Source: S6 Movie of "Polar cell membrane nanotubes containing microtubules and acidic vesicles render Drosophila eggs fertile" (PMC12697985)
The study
The authors film and genetically or chemically perturb the polar cells, a pair of specialised follicle cells at the centre of the border cell cluster, in late Drosophila egg chambers. They ask how these cells behave while the micropyle, the sperm entry channel of the eggshell, is being made, and what the cytoskeleton does in this.

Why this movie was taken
It is the solvent (DMSO) control for egg chambers treated with nocodazole, a drug that depolymerises microtubules. A stage 12 egg chamber is cultured live. Green is GFP driven in polar cells by upd-Gal4 (caption: UAS-GFP; elsewhere in the paper mCD8-GFP, a membrane form, is given for this experiment). Grey appears to be transmitted light (DIC). Single panel, tilted in a black frame, no printed clock. The caption gives 2 h in total; the methods give one frame per 2 min, which for 112 frames would be about 3.7 h, so timing is uncertain. Medium was replaced every hour of imaging. Scale bar 20 µm.

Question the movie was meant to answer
Does the shape of the GFP-labelled polar cells change over time in solvent alone, and if so how, when and in which direction?

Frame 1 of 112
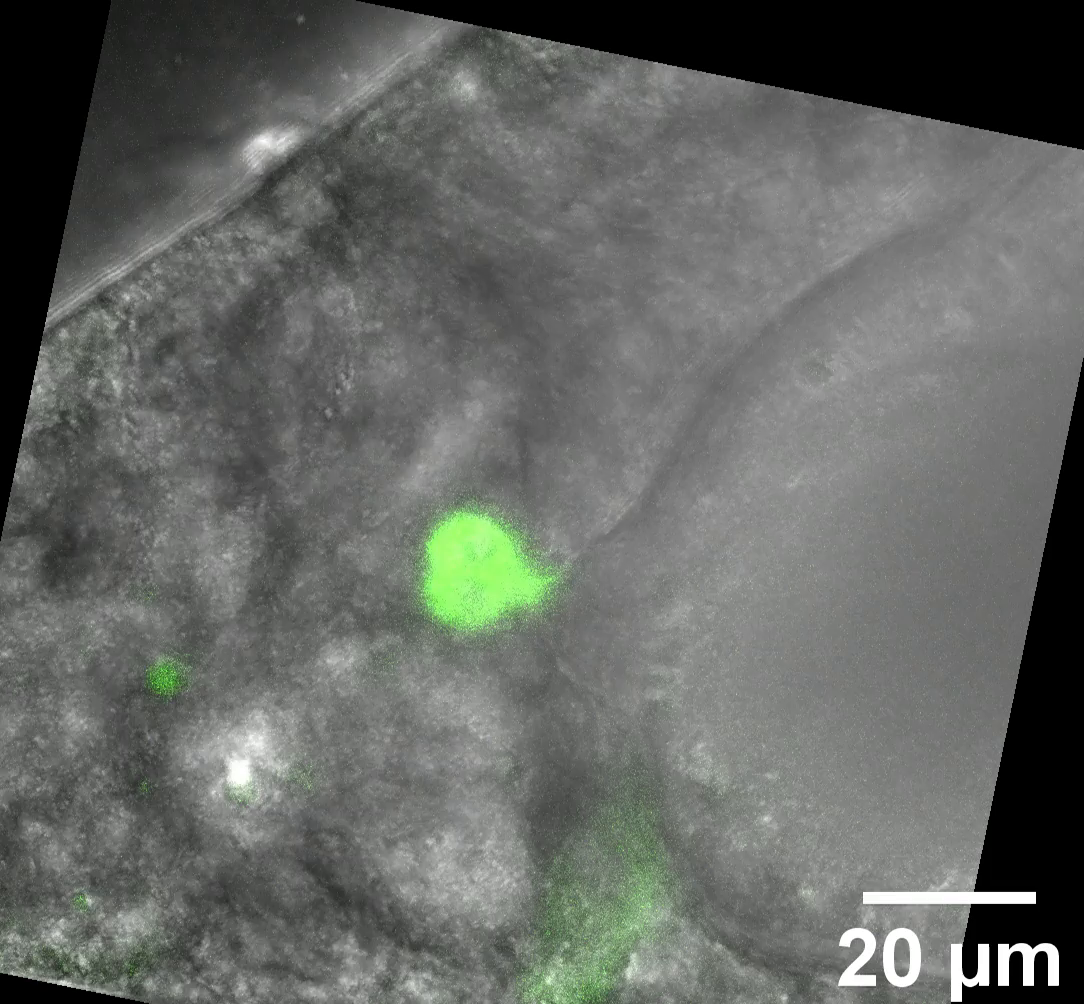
This is the front of a late Drosophila egg chamber, where the yolk-filled oocyte, smooth in transmitted light, meets the granular remains of the nurse cells. Border cells carry the two polar cells here during stage 9 to 10. From other work, the border cells and neighbouring centripetal follicle cells then secrete eggshell around this site and build the micropyle, while the polar cells are thought to keep its channel open with a process that reaches toward the oocyte. Extending and holding such a process would require the cytoskeleton. Nocodazole tests the role of microtubules, and this solvent-only chamber shows what the polar cells do with microtubules intact.

At the start the polar cells already have polarity. The GFP-filled pair forms a rounded body about 12 to 14 µm across, with one short, tapered process of about 4 to 5 µm pointing at the oocyte's anterior tip, where the boundary around the oocyte converges. This suggests that extension has begun, although one frame cannot tell growth from retraction. The signal is saturated, so the two cells cannot be separated and a finer tip could be missed. Weak GFP-channel signal beside the oocyte is probably leaky driver expression or autofluorescence in other follicle cells.

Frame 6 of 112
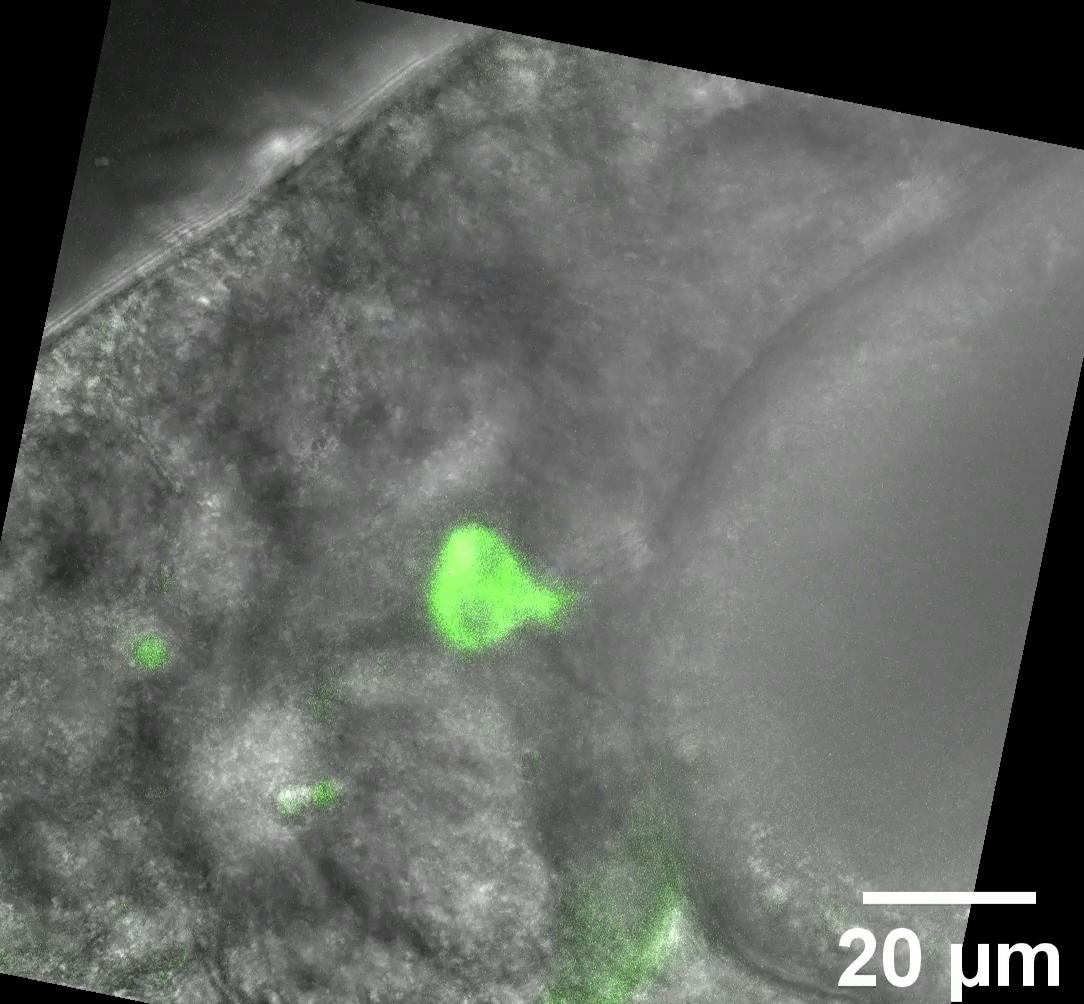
The polar cells keep their polarity and lengthen slightly. The pair goes from a rounded body with a short beak to a pear shape that narrows smoothly into a more distinct process, still aimed at the oocyte. From rear to tip it gains about 1 µm, from about 17 to 18 µm, in small steps across the interval, while the body slims along that axis. Cytoplasm and membrane are perhaps being redistributed toward the process base, although a small tilt or focus change could add to the gain. A dimmer round area within the body is probably a nucleus that excludes much of the GFP, fitting a membrane-enriched reporter.

The oocyte front now looks rounder and lies roughly 9 to 10 µm beyond the visible tip. The boundary convergence noted at the start may thus have depended on focal plane, and contact with the oocyte is not shown.

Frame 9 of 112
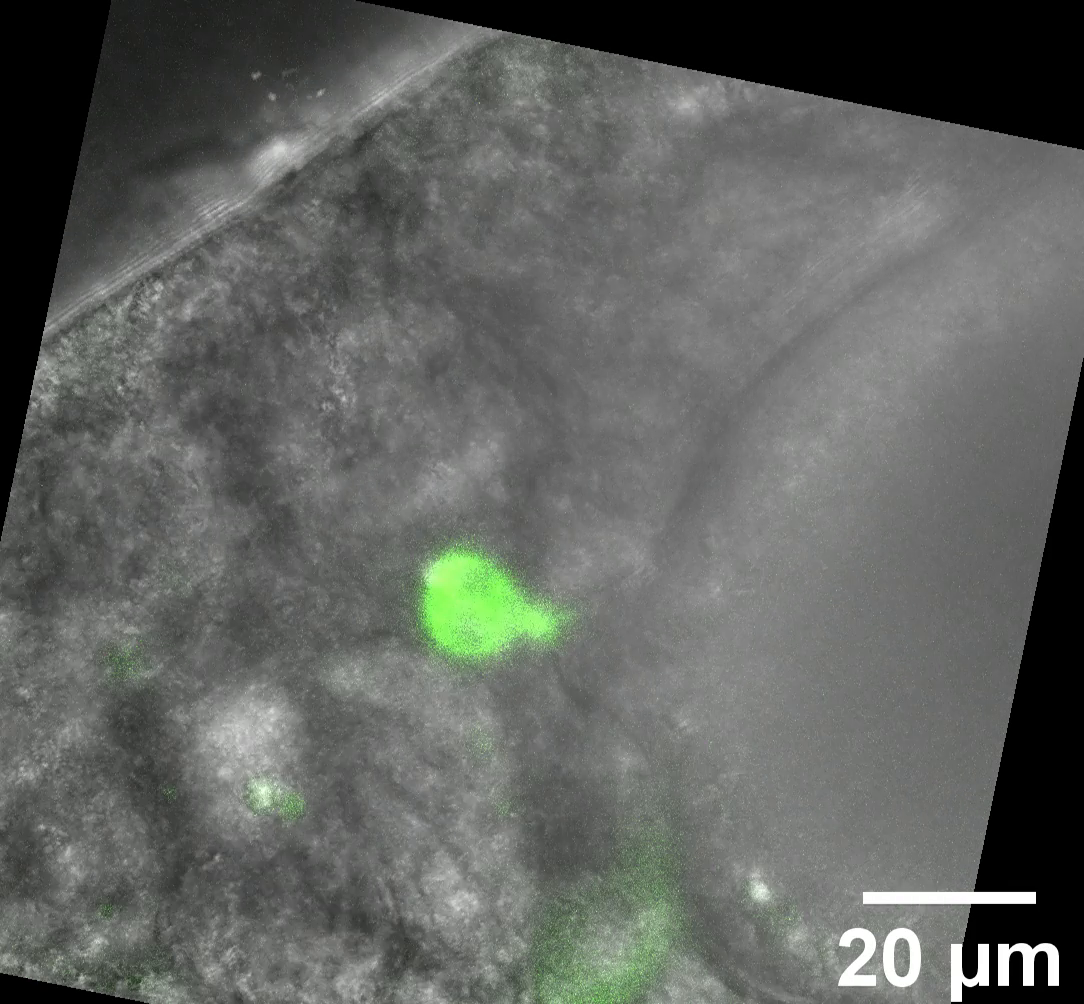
The polar cells hold their process steady while the body behind it rounds up. Across the axis of the process, the body shrinks from about 15 to 14 µm, while the distance from rear to tip stays near 18 µm. The pear shape thus becomes a rounder body with a more sharply set-off process that still points at the oocyte, its tip about 9 µm short. Cortical tension, probably from actomyosin, could round the body without lengthening the process. However, the dim area tentatively called a nucleus also fades, so a slightly different optical slice could explain part of this.

Among the nurse cell remains, small bodies in the GFP channel shift and change outline, and one dims. They may be autofluorescent vesicles or debris in degenerating nurse cells, which neighbouring stretch follicle cells are known to acidify and clear (PMC8228772), but they could also simply be leaving focus. Nothing visible links them to the polar cells.

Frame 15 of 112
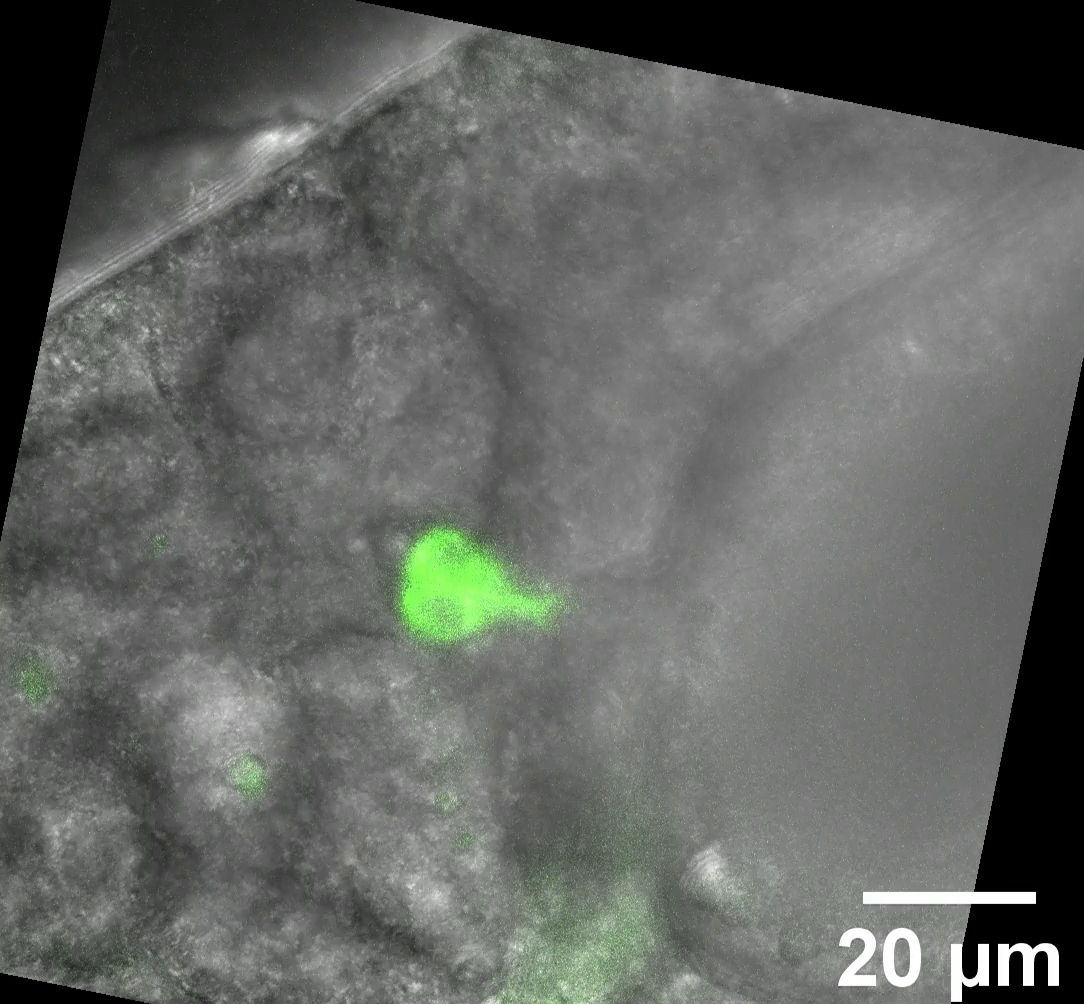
The polar cell pair changes from a round body into a broad-based wedge that funnels into a thinner, more distinct process, still aimed at the oocyte. Rear to tip, the pair now spans about 19 to 19.5 µm against 18 µm at frame 9, while its width stays near 14 µm. The process accounts for roughly 7 to 8 µm of that length. The step is only about 1 µm, but the length has risen gradually since the start, by more than 2 µm in all, so slow elongation is now likely, though a blurred, saturated edge and tilt limit the precision. The pair also drifts with neighbouring nurse cell remains, so its displacement is not migration.

From about frame 12, two dim round areas persist side by side across the process axis, probably the nuclei of the two cells. The fading at frame 9 was therefore probably optical. With the nuclei kept in the rear, the process would be cytoplasm and membrane drawn forward, probably supported by the cytoskeleton, though neither microtubules nor actin is labelled here. Whether both cells contribute to the process cannot be resolved, and contact with the oocyte is still not shown.

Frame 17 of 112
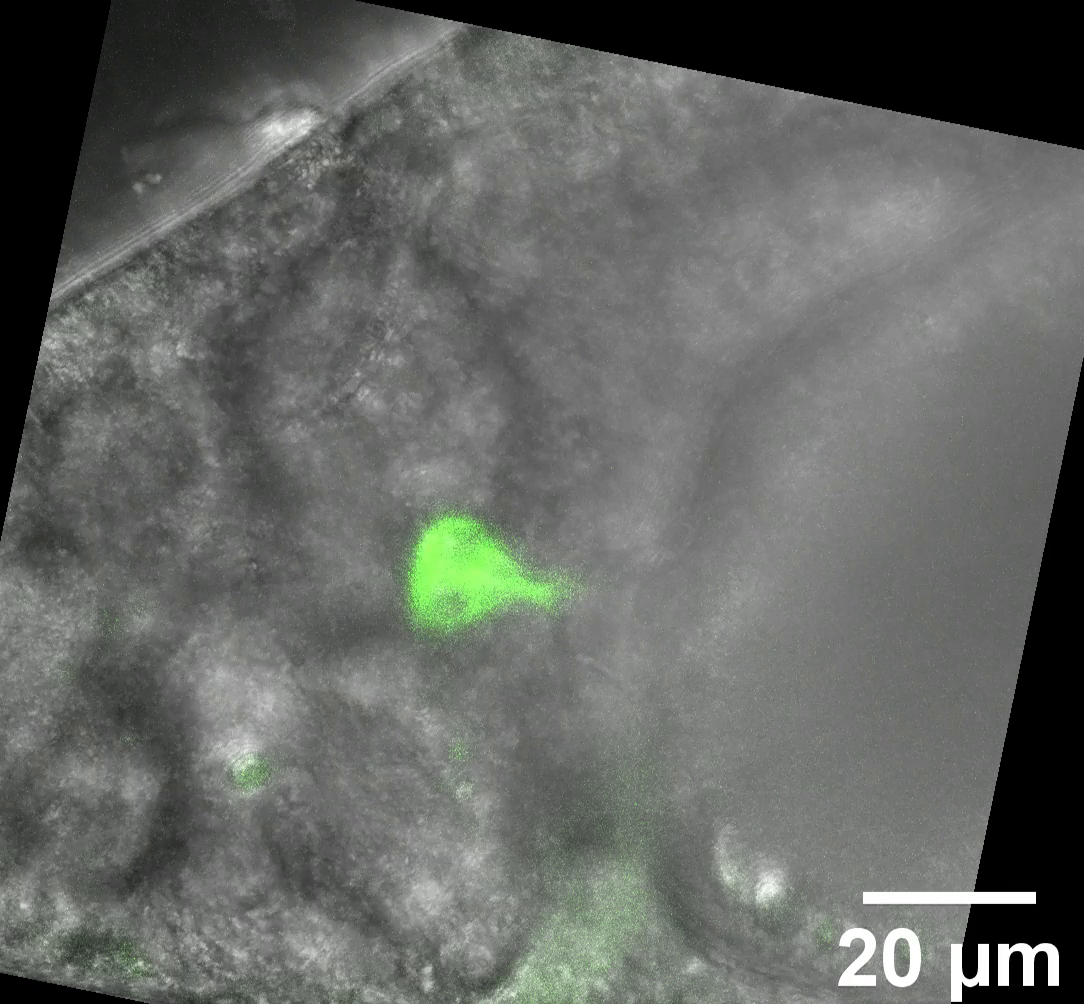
The polar cells keep their process but do not measurably lengthen it. Rear to tip the pair still spans about 19 to 20 µm, and its width stays near 14 µm. What changes is the outline: the rear flattens and the shoulders slope more evenly into the process, making a triangular body with a tapered tip in place of a rounder one with a blunt tip. The cells may be funnelling cytoplasm and membrane toward the process base, but a slight tilt could produce the same profile. The two probable nuclei remain in the rear, so any redistribution leaves them behind.

The pair also shifts by 1 to 2 µm while the surrounding nurse cell remains deform and move unevenly. The polar cells are therefore probably carried by remodelling tissue or sample drift, and the tip's slight approach to the oocyte is not evidence of growth. One GFP-channel body among these remains blurs and then sharpens again, so its brightness changes are at least partly focal, which weakens the link to nurse cell clearance. A gap to the oocyte remains.

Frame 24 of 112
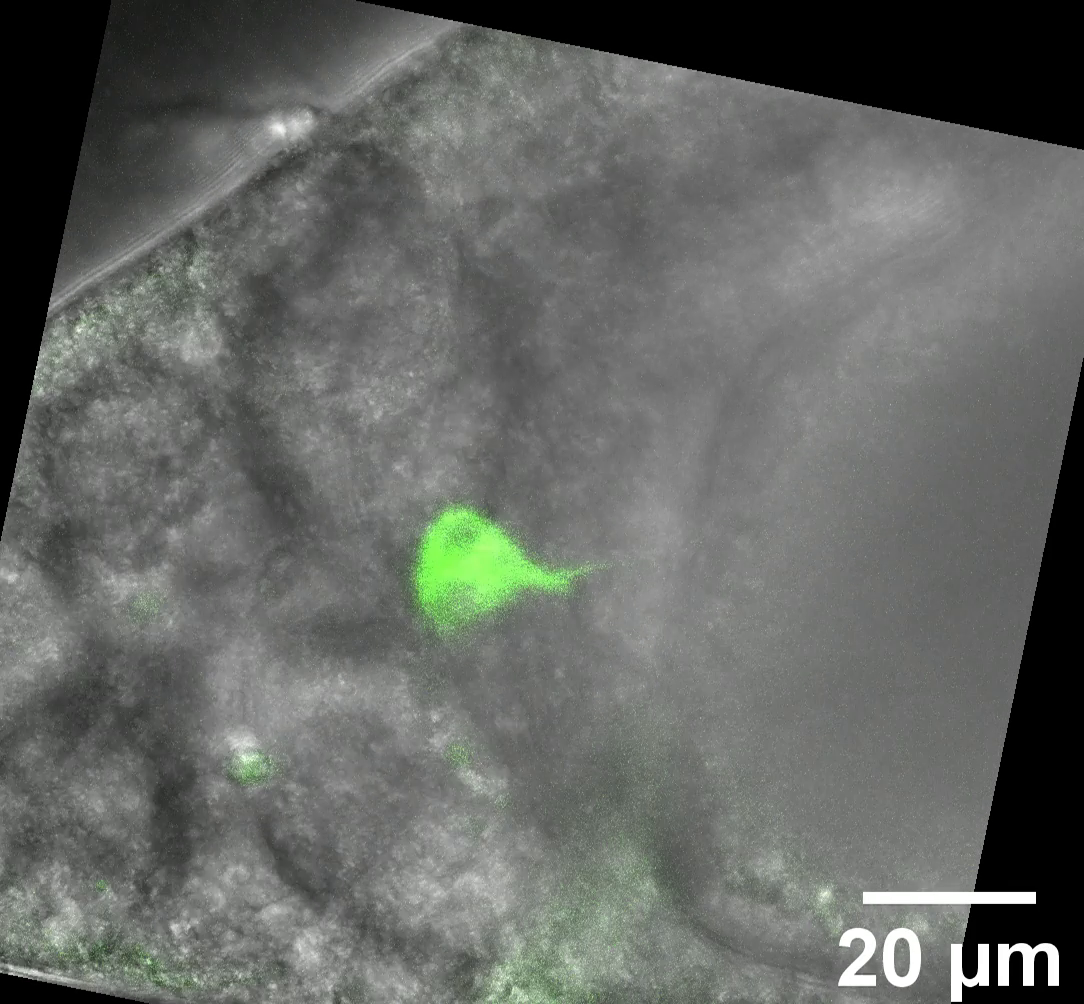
The polar cells now show a fine extension ahead of their thicker process, a candidate for the leading part of the growth. The blunt process still ends about 19 µm from the rear of the pair, much as at frame 17, but a strand well under 2 µm wide runs clearly for about 4 µm beyond it toward the oocyte and fades out roughly 8 µm ahead. A slender leading protrusion, perhaps actin-rich and later invaded by microtubules, could produce this shape.

The strand was only a short haze around frames 17 to 19 and recurs along the same line from about frame 20, so it is a lasting structure, not flicker. It could be growing out or coming into focus. Body width stays near 14 to 15 µm, with both probable nuclei still in the rear, so the pair is not narrowing to supply the extension.

The surrounding nurse cell remains keep changing outline. The oocyte boundary is soft but appears to lie about 12 µm ahead of the blunt tip, beyond the visible end of the strand, so contact is not shown.

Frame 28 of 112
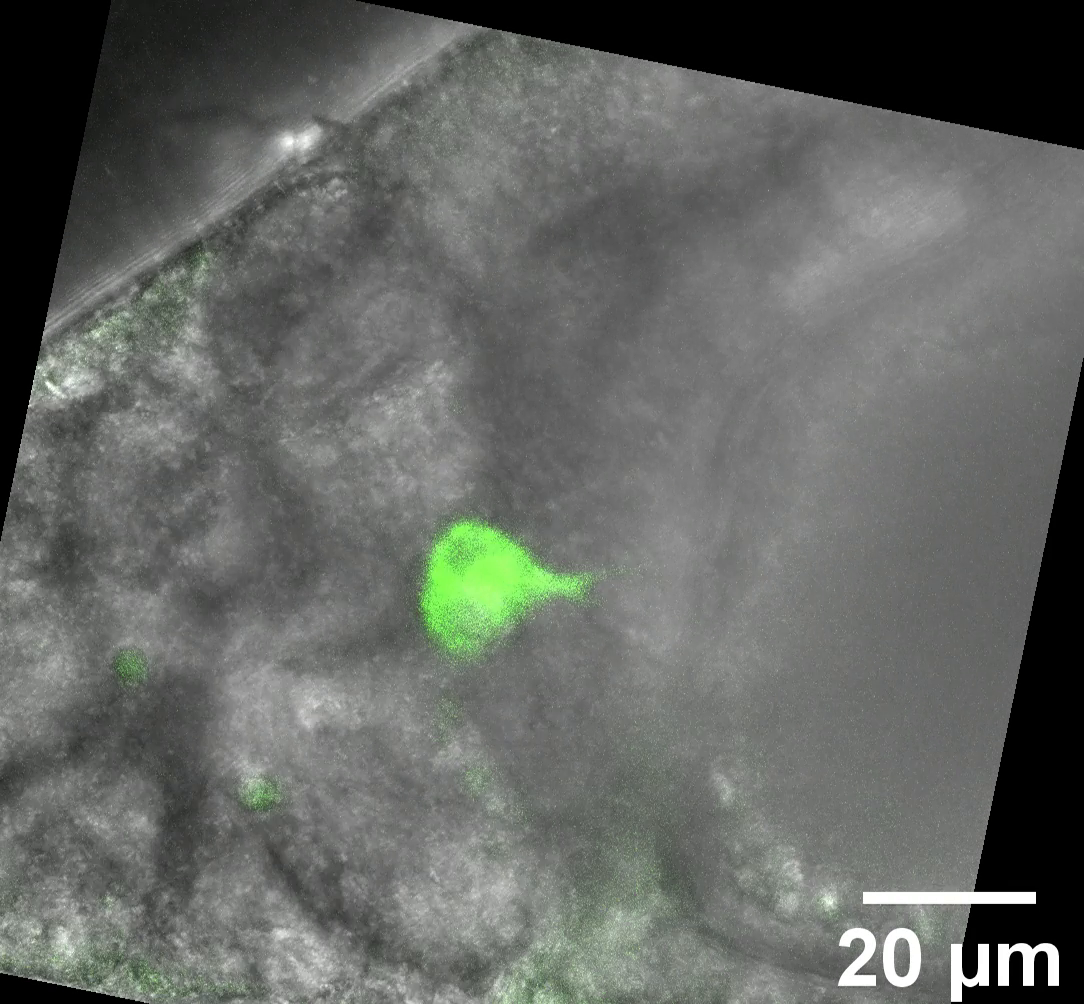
The polar cells hold both parts of their process, a thick shaft and a finer strand ahead of it, without a clear gain in either. The solid shaft ends 19 to 20 µm from the rear of the pair, within about half a micrometre of frame 24. The strand dims to scattered specks in single frames but keeps the same line toward the oocyte, out to roughly 8 µm ahead. A thin protrusion that is maintained before any filling would look like this, though focus affects how much of it shows.

The body does not shrink. Its width rises from about 15 to 16 µm, with both probable nuclei still at the rear, so the cells may be flattening side to side.

Much of the pair's 2 µm displacement is shared with the chamber edge, so it is drift, not migration. One GFP-channel body among the nurse cell remains shifts about 3 µm, in company with the remains around it, fitting local rearrangement there. Oocyte contact is not shown.

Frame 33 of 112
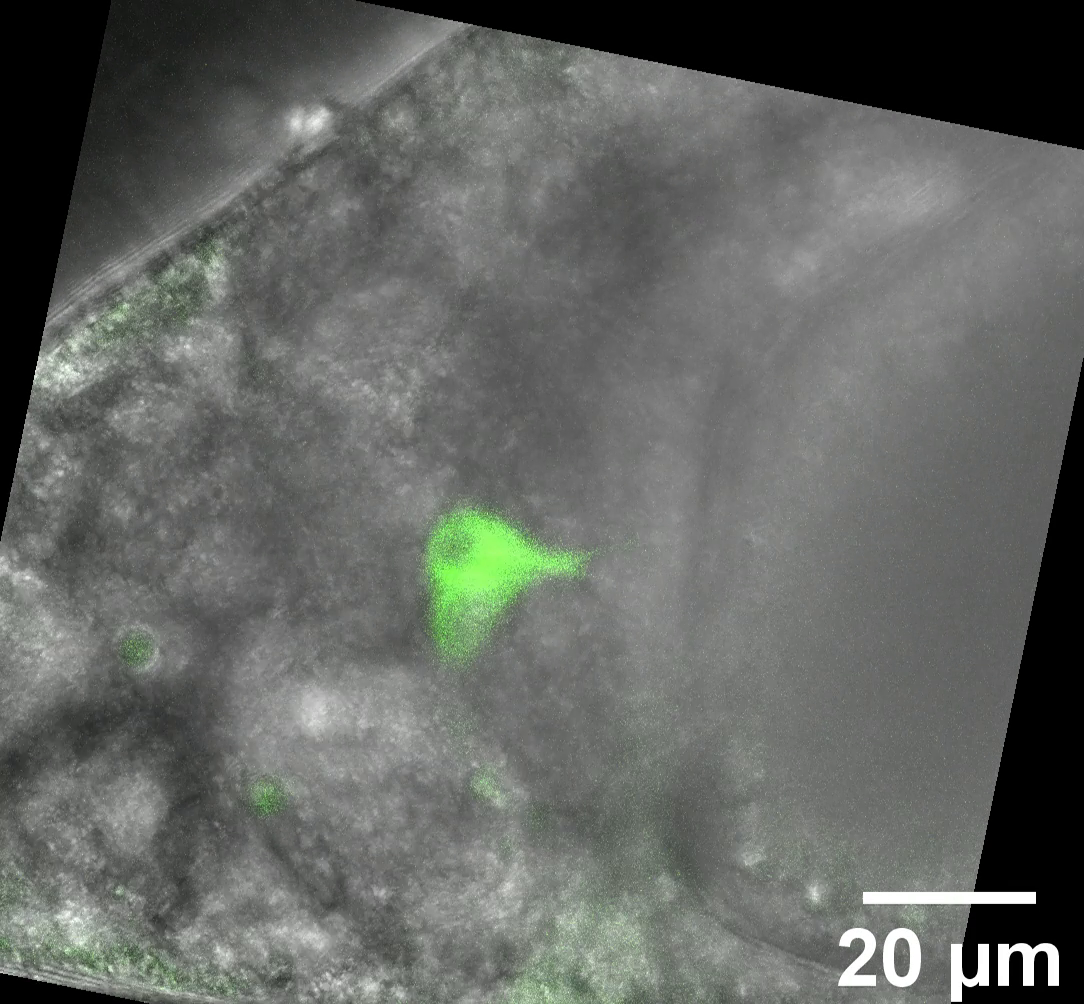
The two polar cells now become unequal, while their shared process holds its length. The cell on one flank keeps a bright, rounded outline and shows a sharp, dim nucleus. The other dims and draws out into a blunt taper, roughly at right angles to the process. This stretches the pair from about 16 to between 17 and 19 µm across. The dimming is clear by frame 31 and lasts, so it is not flicker, but it probably reflects that cell rolling or sloping out of the focal plane more than lost GFP. Pulling or squeezing by remodelling neighbours could cause both.

The solid process ends about 19 µm from the rear. The faint strand ahead of it persists and can be followed for nearly 10 µm toward the oocyte, whose boundary lies roughly 13 µm ahead of the thick tip. The polar cells therefore reach further forward than their bright outline suggests.

The pair and the chamber edge shift together by about 1.5 to 2.5 µm, so this is mostly drift. One GFP-channel body among the nurse cell remains does not follow, consistent with local rearrangement there. Contact with the oocyte is still not shown.

